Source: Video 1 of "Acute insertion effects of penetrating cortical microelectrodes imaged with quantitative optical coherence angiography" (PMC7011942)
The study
The authors image blood vessels in the motor cortex of isoflurane-anaesthetised wild-type (C57BL/6J) mice through a glass window, while silicon microelectrodes are pushed in stepwise.

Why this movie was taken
This is a control animal (W88), with craniotomy and window but no electrode. Four frames: baseline, then three time steps about 30 min apart, the third about 1.5 h after baseline. Columns, left to right: OCT reflectance (grey), angiogram (bright where blood cells move), and flow map (colour codes estimated speed; apparently blue slow, yellow fast; calibrated only for 0-0.8 mm/s, so not for large vessels). Rows, top to bottom: depths of 0-100, 100-300 and 300-500 µm below the window. Overlying vessels or surface debris can shadow deeper layers. No dye is used. Each panel appears to be a 1 × 2 mm scan; no scale bar or clock is printed.

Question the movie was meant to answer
What, if anything, happens to vessels and blood flow over time at each depth after surgery, anaesthesia and window placement alone?

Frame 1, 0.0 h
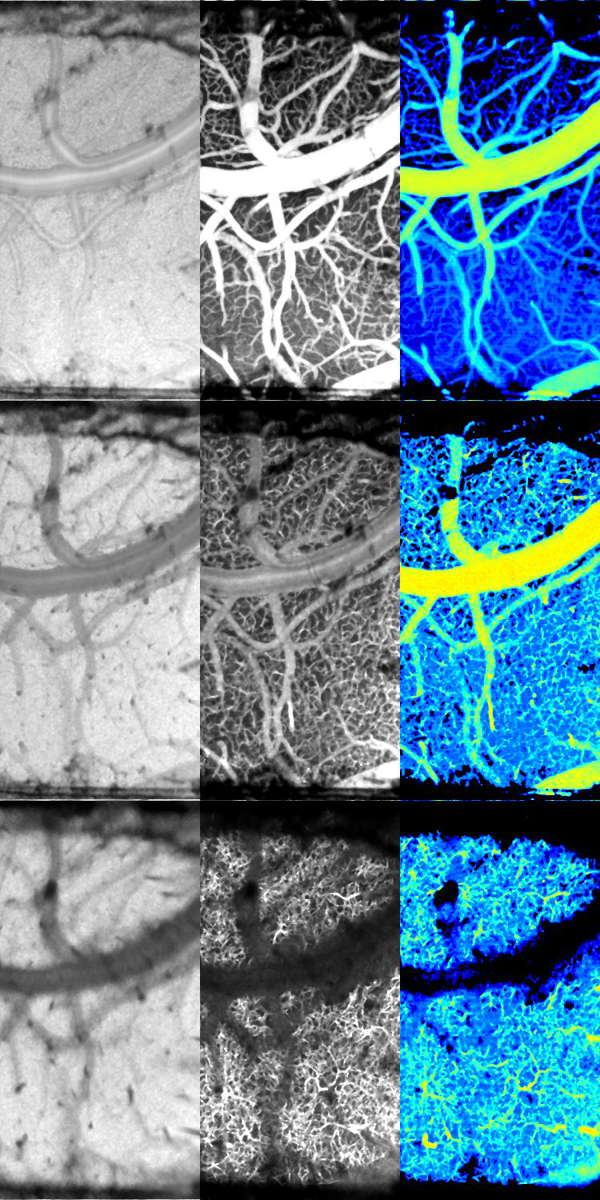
The living motor cortex is fed by arterioles that run over its surface and dive inward, passing blood into a dense capillary mesh where oxygen and glucose reach neurons and glia. Venules then carry the blood back up to surface veins. Smooth muscle on the arterioles and, more slowly, pericytes on the capillaries set vessel tone, and isoflurane is known to dilate mouse cortical arterioles and venules (PMC10030663), so resting flow here is not that of an awake mouse. Moving red cells provide the contrast: a capillary in which they stall would drop out of the angiogram even though its wall remained.

At baseline, the cortex is perfused at all three depths. A broad trunk, probably a draining vein given its calibre and tributaries, crosses the surface among narrower branching vessels, some of which may be arterioles. Below the trunk, two branches run side by side: one sharp-edged, the other a hazier vessel about 50 µm wide that carries moving red cells along its visible course. The capillary mesh fills the spaces between, except for patches beside the far tributary and along the trunk where dark specks in reflectance probably shadow it. At 300–500 µm short, brighter branched vessels probably link the mesh to penetrating arterioles or ascending venules. The trunk's speed is beyond calibration, and the dark band beneath it is its shadow, so capillaries there cannot be judged.

With no electrode inserted, the experiment asks whether this perfusion holds or drifts after surgery under anaesthesia.

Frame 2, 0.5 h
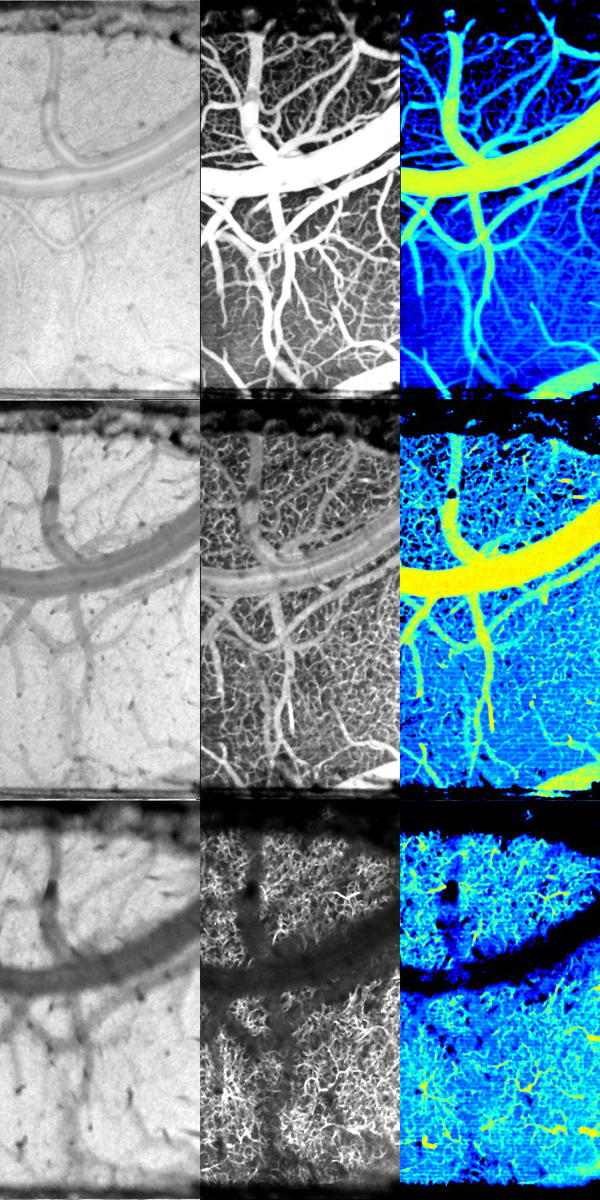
The cortex keeps its overall perfusion over this first half hour. The surface trunk stays about 175 µm wide (taking the scan as 1 mm across), and its tributaries and most branches hold their calibre and connections, so there is no sign of general vasospasm or marked further dilation. The same branched vessels at 300–500 µm still carry moving red cells at similar estimated speeds, and several baseline dark patches shrink as the specks above them clear.

Steady vessel tone under a stable depth of isoflurane would probably account for this, though neither was measured. Scans half an hour apart would miss a brief capillary stall or a transient constriction that had recovered.

One vessel differs. The hazy branch below the trunk begins to lose its moving-blood signal at 100–300 µm near the curved vessel it meets, while its sharp neighbour does not. This could be slower flow in that vessel or a slight change in its depth; one scan cannot tell.

The flow map looks more filled in between capillaries in places, but with stronger horizontal banding, so slight tissue movement, perhaps from breathing, explains that better than newly opened capillaries.

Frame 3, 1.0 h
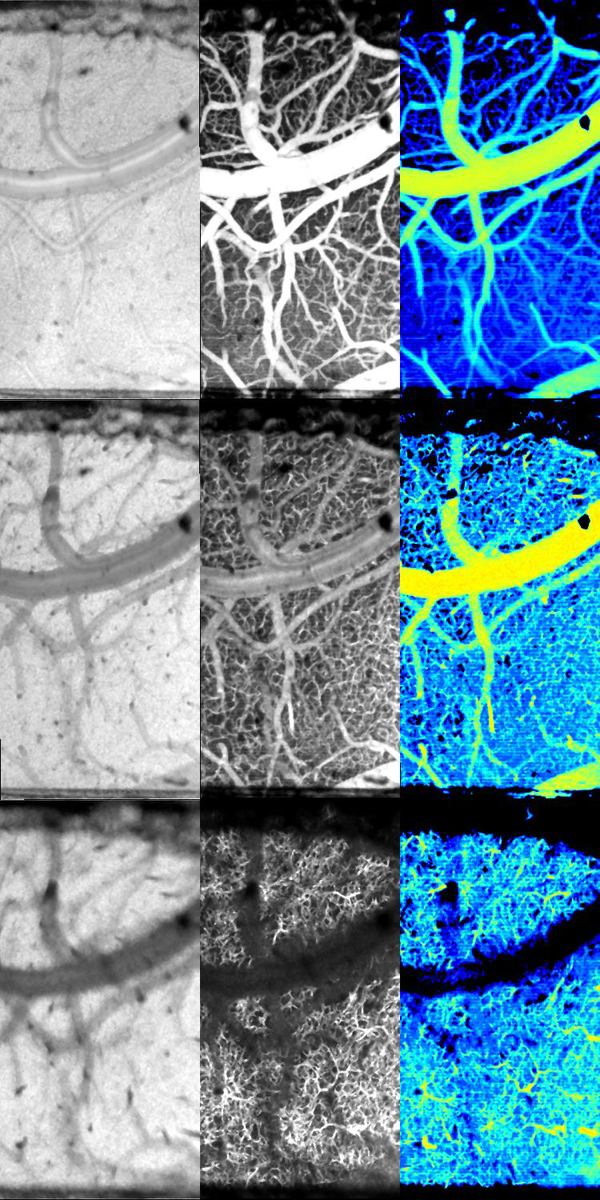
Most of the cortex stays perfused, but one surface vessel is losing its flow signal. The hazy branch below the trunk now breaks up just past the curved vessel: a short stretch is faint and striped at 0–100 µm and has almost vanished at 100–300 µm. Its sharp parallel neighbour is unchanged, and a thin vessel crossing the faint stretch stays crisp, so a shadow from above is unlikely. Slower or intermittent red-cell flow in this branch is the likelier reading, perhaps with blood taking parallel routes; slight compression or a shift in its depth could also contribute. It is probably a venule or a meningeal vessel.

Elsewhere resting tone still looks steady. The trunk and the other branches keep their calibre, and the vessels at 300–500 µm still carry moving red cells.

The new dark gap in the trunk is unlikely to be a clot. Blood moves all around it without narrowing, and it recurs in reflectance at every depth, so debris or a bubble is shadowing the vessel. A similar spot sat at the far window margin half an hour ago and has gone from there, so it may have drifted.

A few small capillary dropouts appear at 100–300 µm near the branches. Some lie under new dark specks in reflectance, so partial shadowing is likelier than local ischaemia, though brief stalls remain possible.

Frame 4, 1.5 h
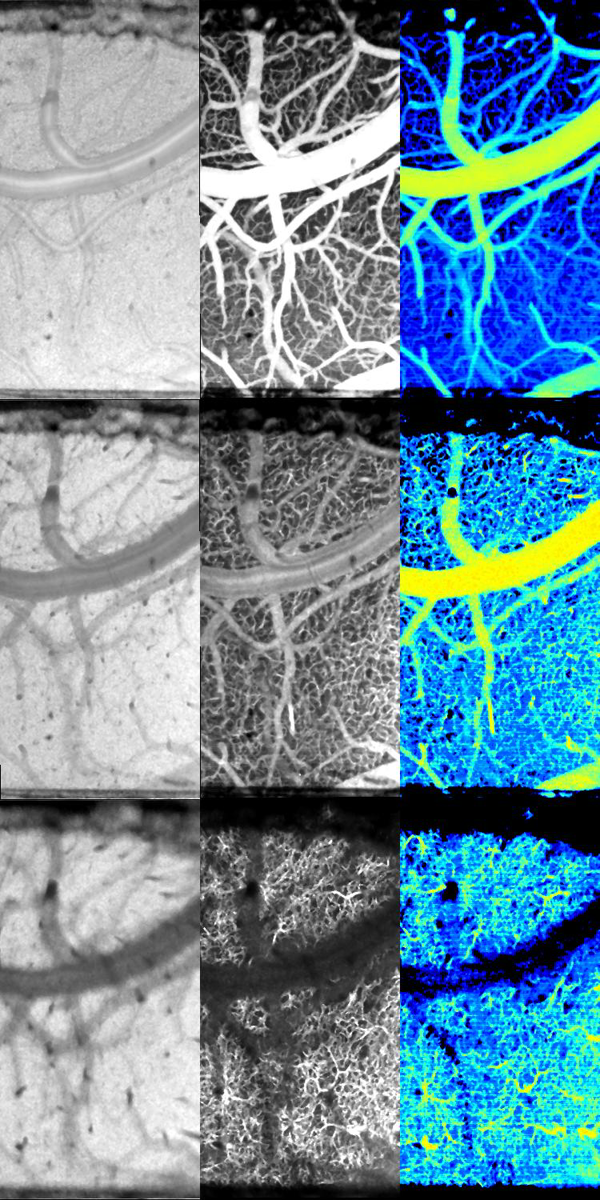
The cortex ends the 1.5 h broadly perfused, but the hazy branch below the trunk has not recovered its baseline signal. Its faint stretch shows slightly more moving blood at 0–100 µm than half an hour ago, yet it stays nearly absent at 100–300 µm, and the fading now reaches its continuation on the other side of the curved vessel. The sharp neighbour still carries signal at the same calibre. At 300–500 µm a darker line now follows the fading branch, and reflectance under it is slightly dimmer. A vessel still full of blood but moving it slowly would fade while still shadowing the capillaries beneath, so slowed flow fits better than an emptied vessel. A change in depth or local compression is not excluded.

The trunk again carries signal without a gap, and the dark spot has left the reflectance at every depth, which confirms that it was a moving obstruction above the tissue. The patch across the trunk has cleared too. At 100–300 µm the earlier capillary dropouts beside the branches refill, while others appear close by, the largest under a dark speck, so shifting shadows explain them better than spreading ischaemia. The mesh beyond the trunk looks fuller at both deeper levels, perhaps from a clearer light path.

Vessel calibre and most red-cell flow therefore show no general drift after surgery and window placement, with one branch as the exception. This is one animal, and trunk speed remains uncalibrated.

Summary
Arterioles deliver blood through the mouse motor cortex to a dense capillary mesh, and venules return it to surface veins. Vessel tone sets this flow, and moving red cells make it visible. At 0.0 h all three depths are perfused, with a large trunk, probably a vein, crossing the surface. The trunk (about 175 µm wide) and most branches keep their calibre and connections throughout, and the same branched vessels at 300–500 µm carry moving red cells in every frame. One vessel does change: a hazy branch about 50 µm wide below the trunk starts to fade at 100–300 µm by 0.5 h, breaks up near the curved vessel it meets at 1.0 h, and recovers only slightly at the surface by 1.5 h, while its sharp parallel neighbour holds steady. Slowed or intermittent flow in that branch is the likeliest reading. A dark gap in the trunk at 1.0 h recurs in reflectance at every depth and is gone by 1.5 h, so it was debris or a bubble, not a clot. Overall perfusion shows no general decline, consistent with steady vessel tone under anaesthesia, though tone was not measured.

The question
Partly answered. At 0–100 µm most vessels keep their calibre, but one branch loses much of its moving-blood signal along part of its course. At 100–300 µm that branch nearly disappears in places, while small capillary dropouts come and go, some under moving specks. At 300–500 µm the mesh persists, with a darker line under the fading branch at 1.5 h. Beyond the trunk, dropouts in the flow map shrink from about 9% to 4% of a sampled area at 100–300 µm and from 7% to 3% at 300–500 µm, probably because specks cleared. In a companion movie with electrode shanks in view, the same measure at 300–500 µm rises from under 1% to about 30%, so a broad loss would have shown. The baseline already follows surgery, window placement and presumably anaesthesia, so the movie tests drift afterwards, not their immediate effects. One animal and half-hour gaps leave brief or modest changes undetected.

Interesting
1. One surface branch fades progressively while its parallel neighbour does not, and a thin vessel crossing it stays sharp. Slowed or intermittent flow, diverted through parallel routes or limited by slight compression under the window, could explain this; a small depth shift is the main alternative (moderate confidence in a real flow change). Line-scan two-photon imaging with plasma dye, and depth cross-sections, would separate them.

2. A short segment of the tributary entering the trunk from above stays dim in every frame, within the vessel's own walls and with a strong shadow beneath. Specks beside it at baseline clear while the dim segment stays. A steep dip or junction, where blood runs along the light beam, could explain this at least as well as a fixed obstruction (low to moderate confidence). Depth-resolved cross-sections and plasma dye would test this.

3. The trunk at 100–300 µm contains lengthwise bright and dark bands that persist in all frames. Red cells aligned by shear are known to scatter more light back at the top and bottom of a vessel than at its sides (PMC6042878), which could contribute; incompletely mixed streams from tributaries are also possible (low to moderate confidence). Doppler profiles upstream and downstream of each junction, at several beam angles, would help.

